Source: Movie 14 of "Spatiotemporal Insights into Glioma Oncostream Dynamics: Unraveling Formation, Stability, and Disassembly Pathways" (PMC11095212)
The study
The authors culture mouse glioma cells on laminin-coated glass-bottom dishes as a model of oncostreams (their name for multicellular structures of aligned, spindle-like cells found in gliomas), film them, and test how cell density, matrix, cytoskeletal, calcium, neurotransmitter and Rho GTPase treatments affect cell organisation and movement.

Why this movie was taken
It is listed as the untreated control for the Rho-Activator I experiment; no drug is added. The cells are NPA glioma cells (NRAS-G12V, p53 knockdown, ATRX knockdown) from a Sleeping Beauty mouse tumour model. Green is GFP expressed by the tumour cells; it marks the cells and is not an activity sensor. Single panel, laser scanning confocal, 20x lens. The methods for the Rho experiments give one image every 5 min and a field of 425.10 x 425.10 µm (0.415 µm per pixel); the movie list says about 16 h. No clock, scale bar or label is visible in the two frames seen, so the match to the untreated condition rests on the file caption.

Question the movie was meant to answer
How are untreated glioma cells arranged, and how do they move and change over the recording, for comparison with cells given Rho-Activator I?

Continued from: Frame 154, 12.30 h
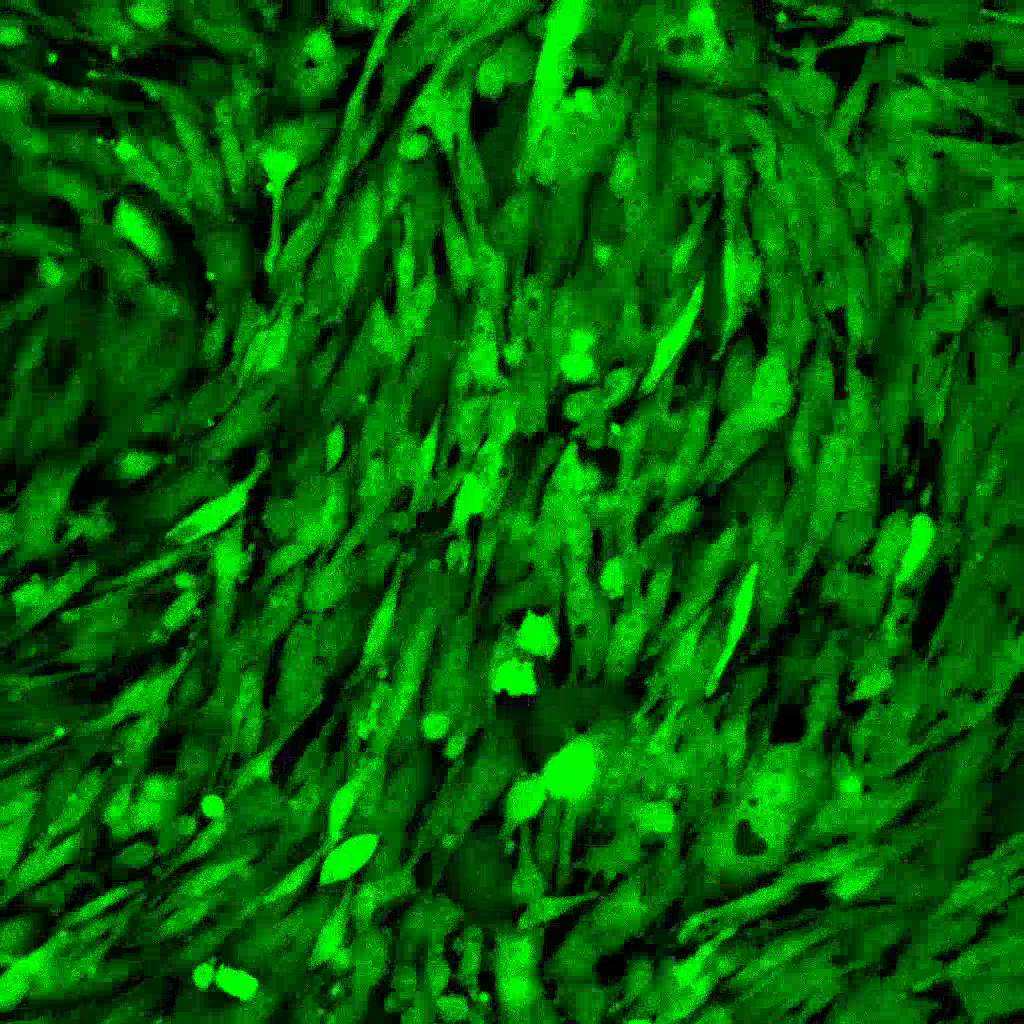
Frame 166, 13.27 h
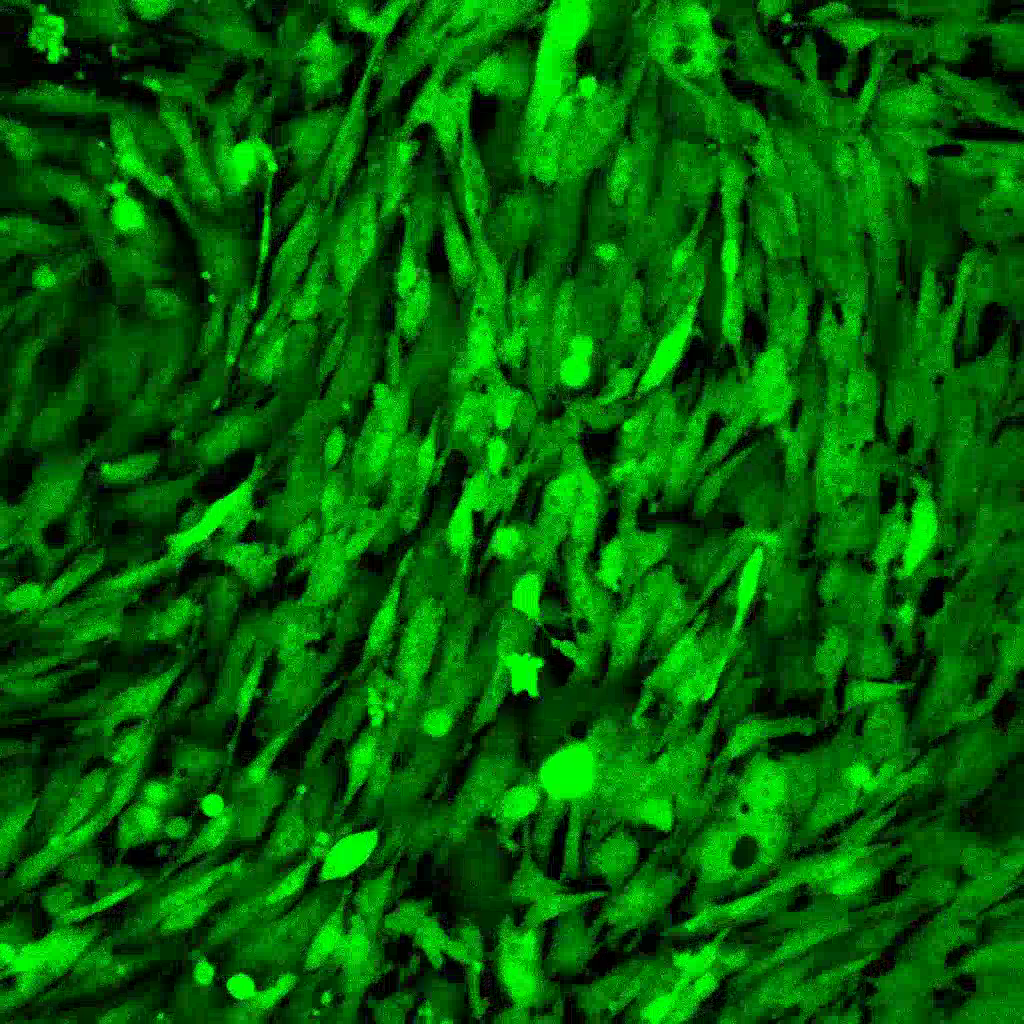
A lower-central cell is being pulled apart between two anchored ends while the surrounding sheet keeps its axis. The upper cell of the contracted pair stretches obliquely by 12.62 h, becomes a dumbbell by 12.94 h, and by 13.11–13.27 h is a compact body joined by fine strands to a smaller, angular piece. The unequal halves, and no smooth sphere just before, favour a tethered process thinning under actomyosin tension, perhaps tearing, although delayed, asymmetric cytokinesis is possible. Its partner becomes star-shaped, with points that could be retraction fibres or short protrusions.

Elsewhere, a gap opens in the upper-left corner from about 12.94 h and a cluster of bright, bubble-like bodies lies there by 13.27 h. A dimmer cluster emerges left of the pair from about 13.11 h. Apoptotic blebbing is likely, but earlier clusters resolved into intact cells.

The slender right-hand spindle draws its lower body up the axis, keeping a thin tail, so crawling continues alongside probable cell loss.

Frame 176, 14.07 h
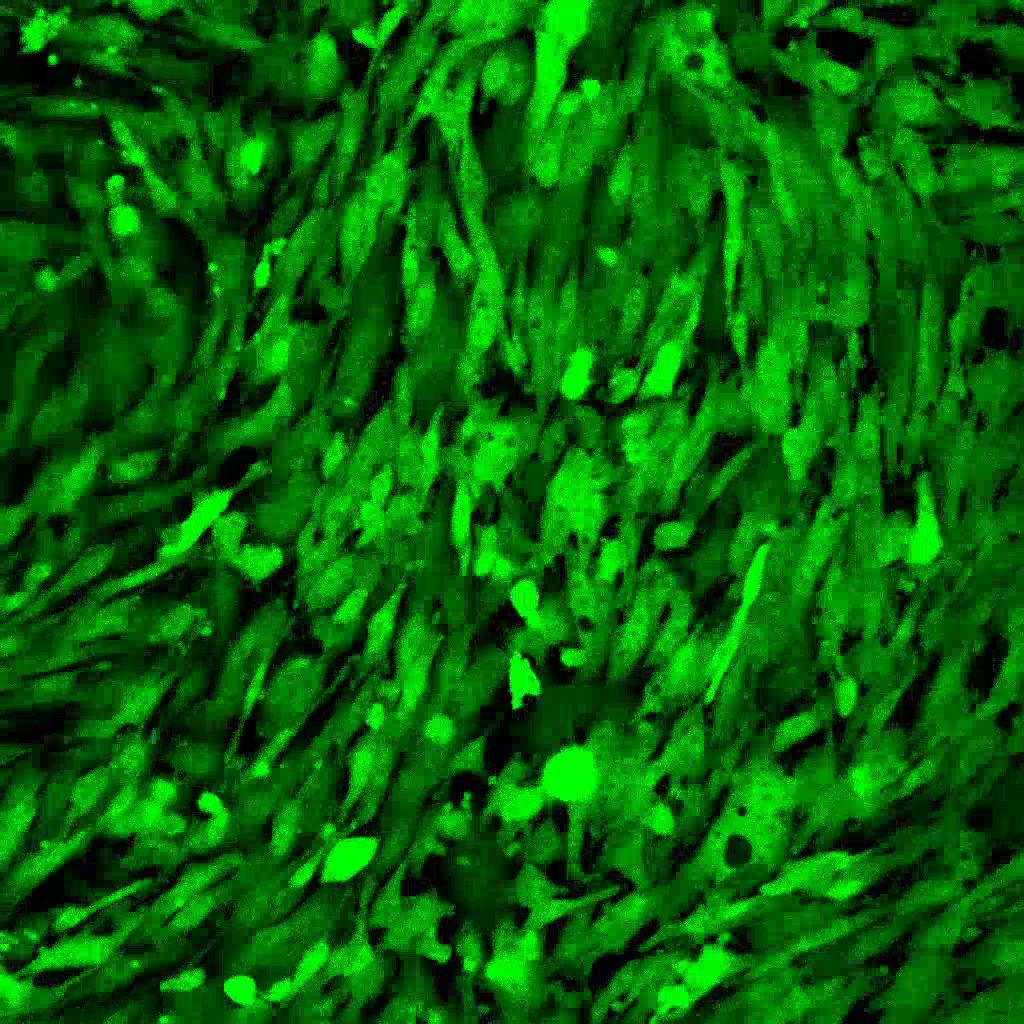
Cells are resolving stretched processes in opposite ways, losing some and keeping others, while the sheet holds its axis. The upper-left spindle's long process turns beaded by about 13.5 h and is severed from the body by 13.75 h. The compact oval body stays above, while the cut piece shortens toward its swollen lower tip and is a small bright remnant by 14.07 h. Recoil toward that end suggests the tip still gripped laminin when the process broke. In the lower-central cell, the strands vanish by 13.43 h and the smaller piece rounds up, favouring tearing; delayed division remains possible. Its jagged partner stays contracted.

By contrast, the slender right-hand spindle keeps its lower tip in place while its process thickens from about 13.67 h. That end was therefore probably still anchored, not merely a tail being drawn up as I suggested.

The bright central spindle withdraws its upper taper and becomes blunt, while a cell below it spreads into a fan by 14.07 h. The upper-left corner debris remains ragged, consistent with death; the largest round cell becomes more spherical, still without cleavage.

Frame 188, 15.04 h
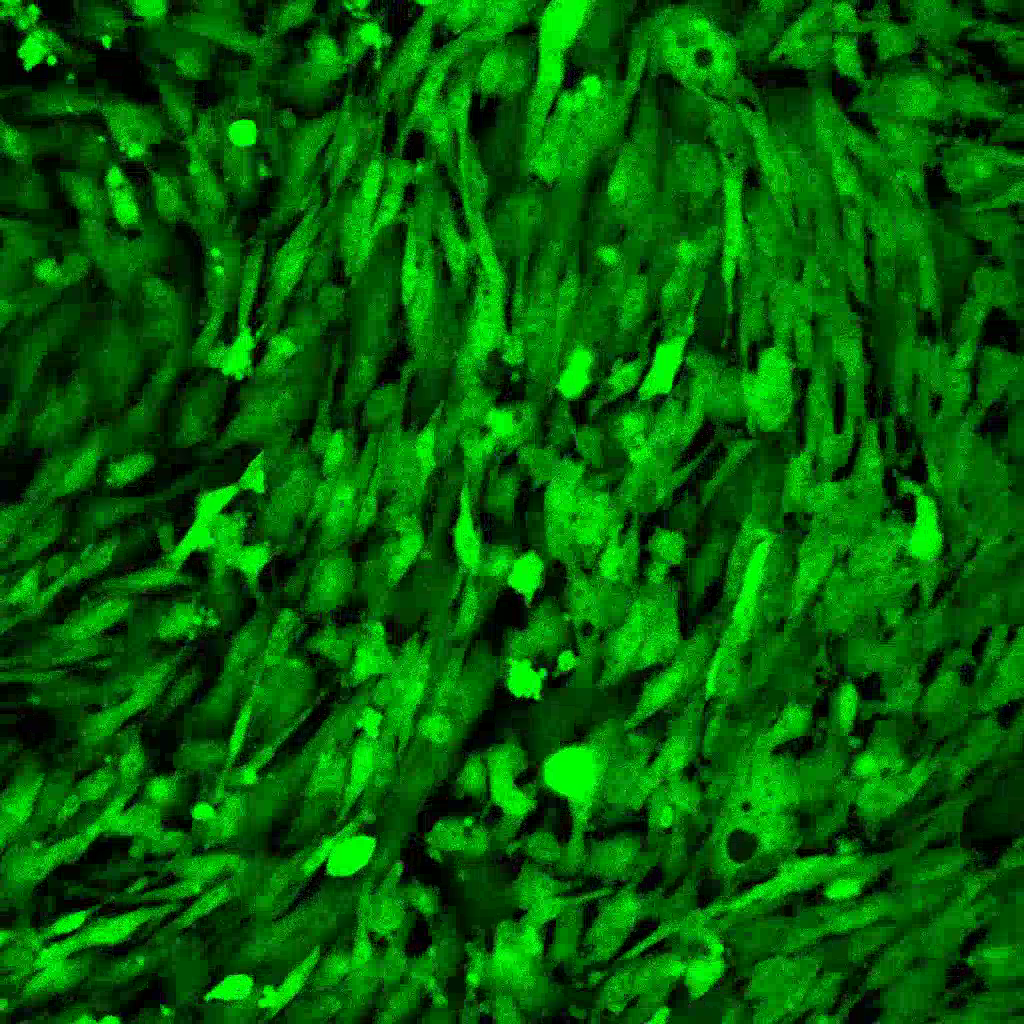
Contracted cells keep changing shape without re-spreading, while neighbouring spindles keep crawling and the sheet holds its axis. In the lower-central pair, the upper cell rounds by about 14.39 h, then becomes angular. Its jagged partner puts out a foot-like point at 14.39 h, becomes star-shaped by 14.55 h and ends as a knobbly mass, so cortical tension probably still outweighs laminin grip. Just above, a small spindle thickens low down and draws out a fine upper taper, suggesting its body is moving down the axis.

The upper-left oval cell sends out another process with a swollen end from 14.63 to 14.87 h, then snaps back into a small sphere by 14.95-15.04 h, leaving only a tiny piece near the former tip. A process breaking under tension fits better than division. The severed remnant below it breaks into beads by about 14.55 h, and a paler neighbour further down the axis contracts into a bright, jagged mass from about 14.9 h.

The slender right-hand spindle thickens further between stable ends, supporting anchorage. The largest round cell becomes slightly teardrop-shaped above a stalk-like process, still undivided.

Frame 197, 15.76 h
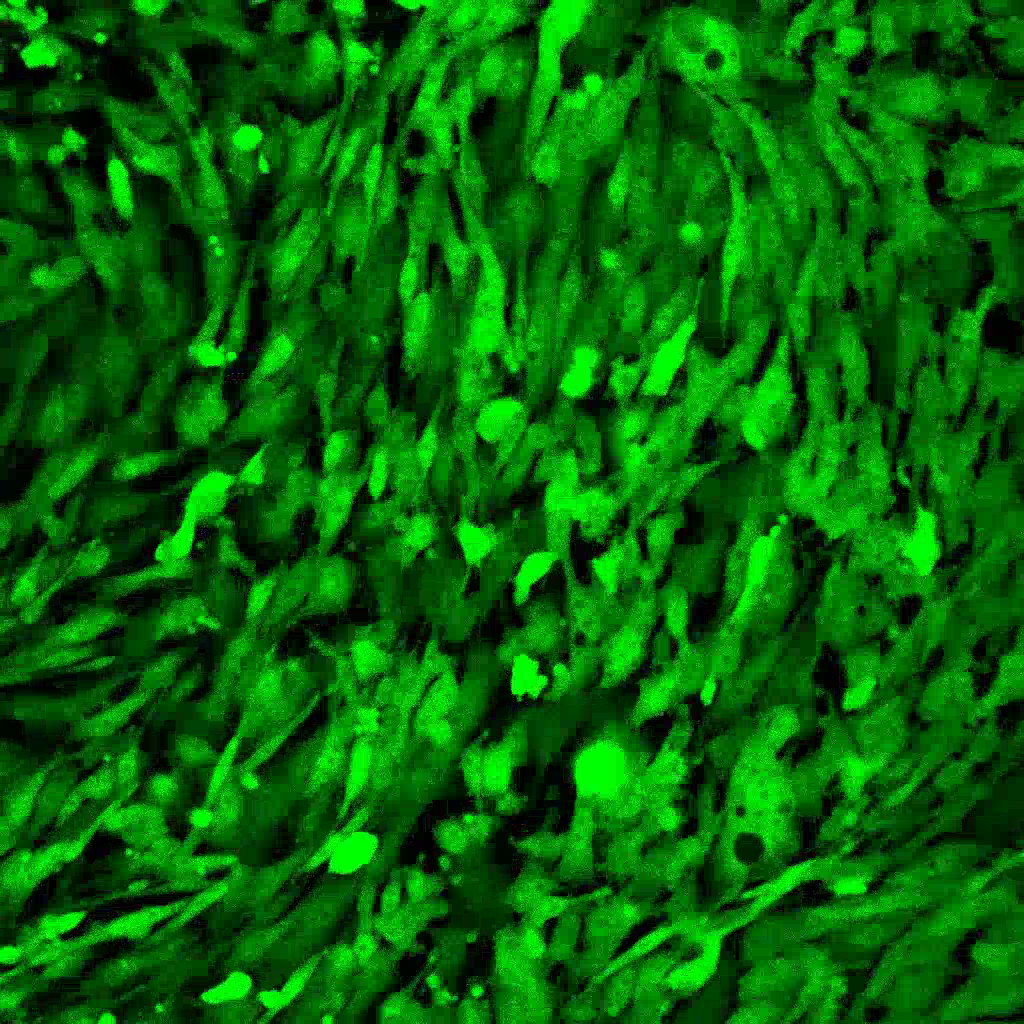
Contracted cells are still drawing in processes and rounding, so the centre loosens while the sheet around it keeps its axis better: the average direction is unchanged, but central cells are now shorter and less evenly aligned. In the lower-central region, the small spindle loses its fine upper taper by about 15.28 h and gathers into a compact, angular body, so that taper was probably a trailing tail. The upper cell of the contracted pair stretches from about 15.28 h into a curved oval, whereas its knobbly partner barely changes.

The slender right-hand spindle starts to fail at both ends: by 15.76 h its upper tip is beaded and a small piece looks nearly separate at its lower tip. Actomyosin tension against persistent anchorage could break such a process, which qualifies my reading of stable ends.

Near the centre, a larger smooth round cell appears by about 15.44 h and persists, consistent with mitotic entry or adhesion loss, though no cleavage follows. The largest round cell shifts about 10 µm sideways within some 10 min near 15.6 h, after moving little all day, and becomes spherical again; the stalk beneath it follows, so it may still be tethered.

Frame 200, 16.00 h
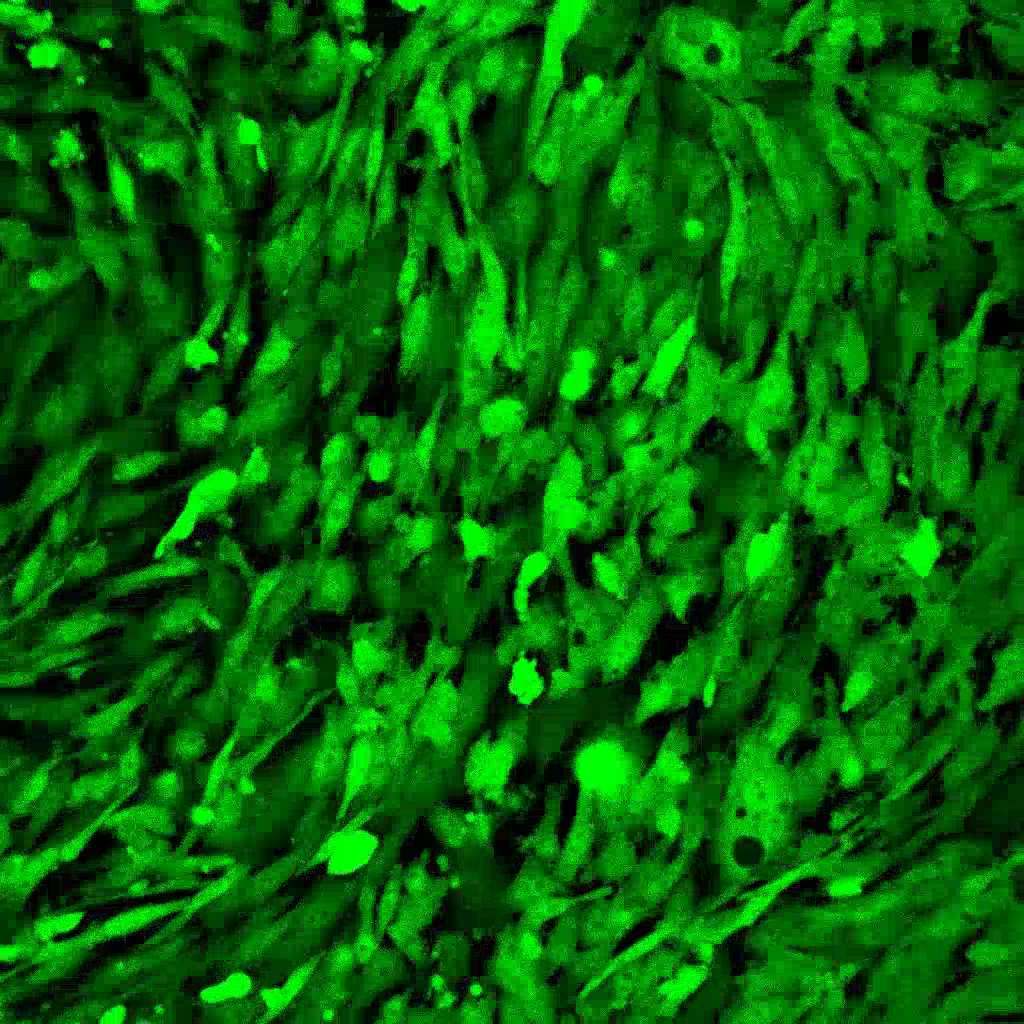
The slender right-hand spindle now gives way along its stretched process, while the surrounding sheet keeps its axis. Its body gathers toward the upper end within about 10 min, leaving the lower piece in place and only a faint strand between them. Actomyosin tension against a still-gripped tip probably thinned or tore the process. The beaded upper tip becomes a taper again, so those beads need not have meant fragmentation.

Nearby, a small tapered cell draws in its tail and a gap opens by 15.92–16.00 h, while another gap farther right narrows as neighbours fill it. In the contracted pair, the upper cell extends a short lower process, but its knobbly partner and the largest round cell barely change. The smooth central round cell turns lumpy without clear cleavage, so mitosis there remains unproven.

Over 16 h, then, the untreated sheet keeps one dominant axis through uneven, individual crawling, reversible rounding, repeated breakage of stretched processes and probable scattered death, but local alignment in its centre ends weaker than it began.

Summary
These glioma cells behave as a crowded, locally aligned sheet in which the shared direction outlasts individual shape. From 0.00 h, spindles share an oblique axis through the centre, bordered by domains at other angles. Single cells slide along that axis in both directions. They extend processes, probably by actin protrusion, then withdraw them by actomyosin contraction, as left of centre at about 2–3.3 h. Neighbours close the gaps they leave.

Cells also round and re-spread repeatedly, so rounding, and even breaking into small round bodies, does not by itself show mitosis or death. A lower-left cell pinches in two at about 0.4–0.5 h, but its halves rejoin at about 3.46 h: probably a failed division. Another division is possible at 4.3–4.5 h. A broad central cell collapses at about 11.1 h and leaves small fragments. Late on, stretched processes break in several cells (about 13.4, 13.75, 14.95 and 15.8–16 h).

By 16.00 h the mean axis is unchanged, but central cells are shorter and local alignment there has dropped by nearly a third.

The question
The movie answers this partly. Untreated cells form a near-confluent sheet of locally aligned domains, best kept outside the centre. Movement is uneven and mostly along the axis: local displacements are nearly twice as large along it as across it, yet average to about 1 µm/h over the whole movie. That argues against a flock; two-way traffic fits, as in glioma streams (PMC9232499), but local averaging cannot separate it from back-and-forth jostling. Two bright right-hand spindles end only about 40 µm from where they began.

In the companion Rho-Activator I movie, nearly all cells are round by mid-recording and alignment is lost, so the late loosening here is mild by comparison. One field per condition, without single-cell tracking, cannot give speeds or statistics, and the untreated label rests on the caption.

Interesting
1. The large lower-right cell has small unlabelled inclusions at 0.00 h and a void about 5 µm wide at 3.3 h; it then mostly leaves view. A slit appears by about 9.6 h and opens into a void about 12–14 µm wide by 11–12 h, rounding by 14 h. Vacuoles may swell or fuse, or the cell may have engulfed a GFP-poor neighbour. In an upper-right cell two adjoining voids become one at about 12.4 h without clear gain in size, so one may simply have left focus. Dextran, LAMP1 and membrane labelling with z-stacks would distinguish these.

2. The rejoined lower-left cell is probably binucleate; in other cells, furrow regression produces tetraploidy (PMC9688779). I am fairly sure the halves rejoin, less of the nuclei, which are unlabelled. The largest bright round cell, undivided for 16 h, might be a similar polyploid cell, or an arrested or loosely held one. A live DNA dye, a RhoA sensor and a viability dye would test this.

3. Central cells shorten and lose alignment late without added drug, clearest after about 13.5 h. Another untreated control from the same paper becomes more aligned over its recording, so this is not a general feature of such cultures. Crowding, medium depletion or light damage could weaken adhesion, and the drift could confound the Rho comparison. Unilluminated fields, varied light dose, and paxillin and caspase-3 staining would help.

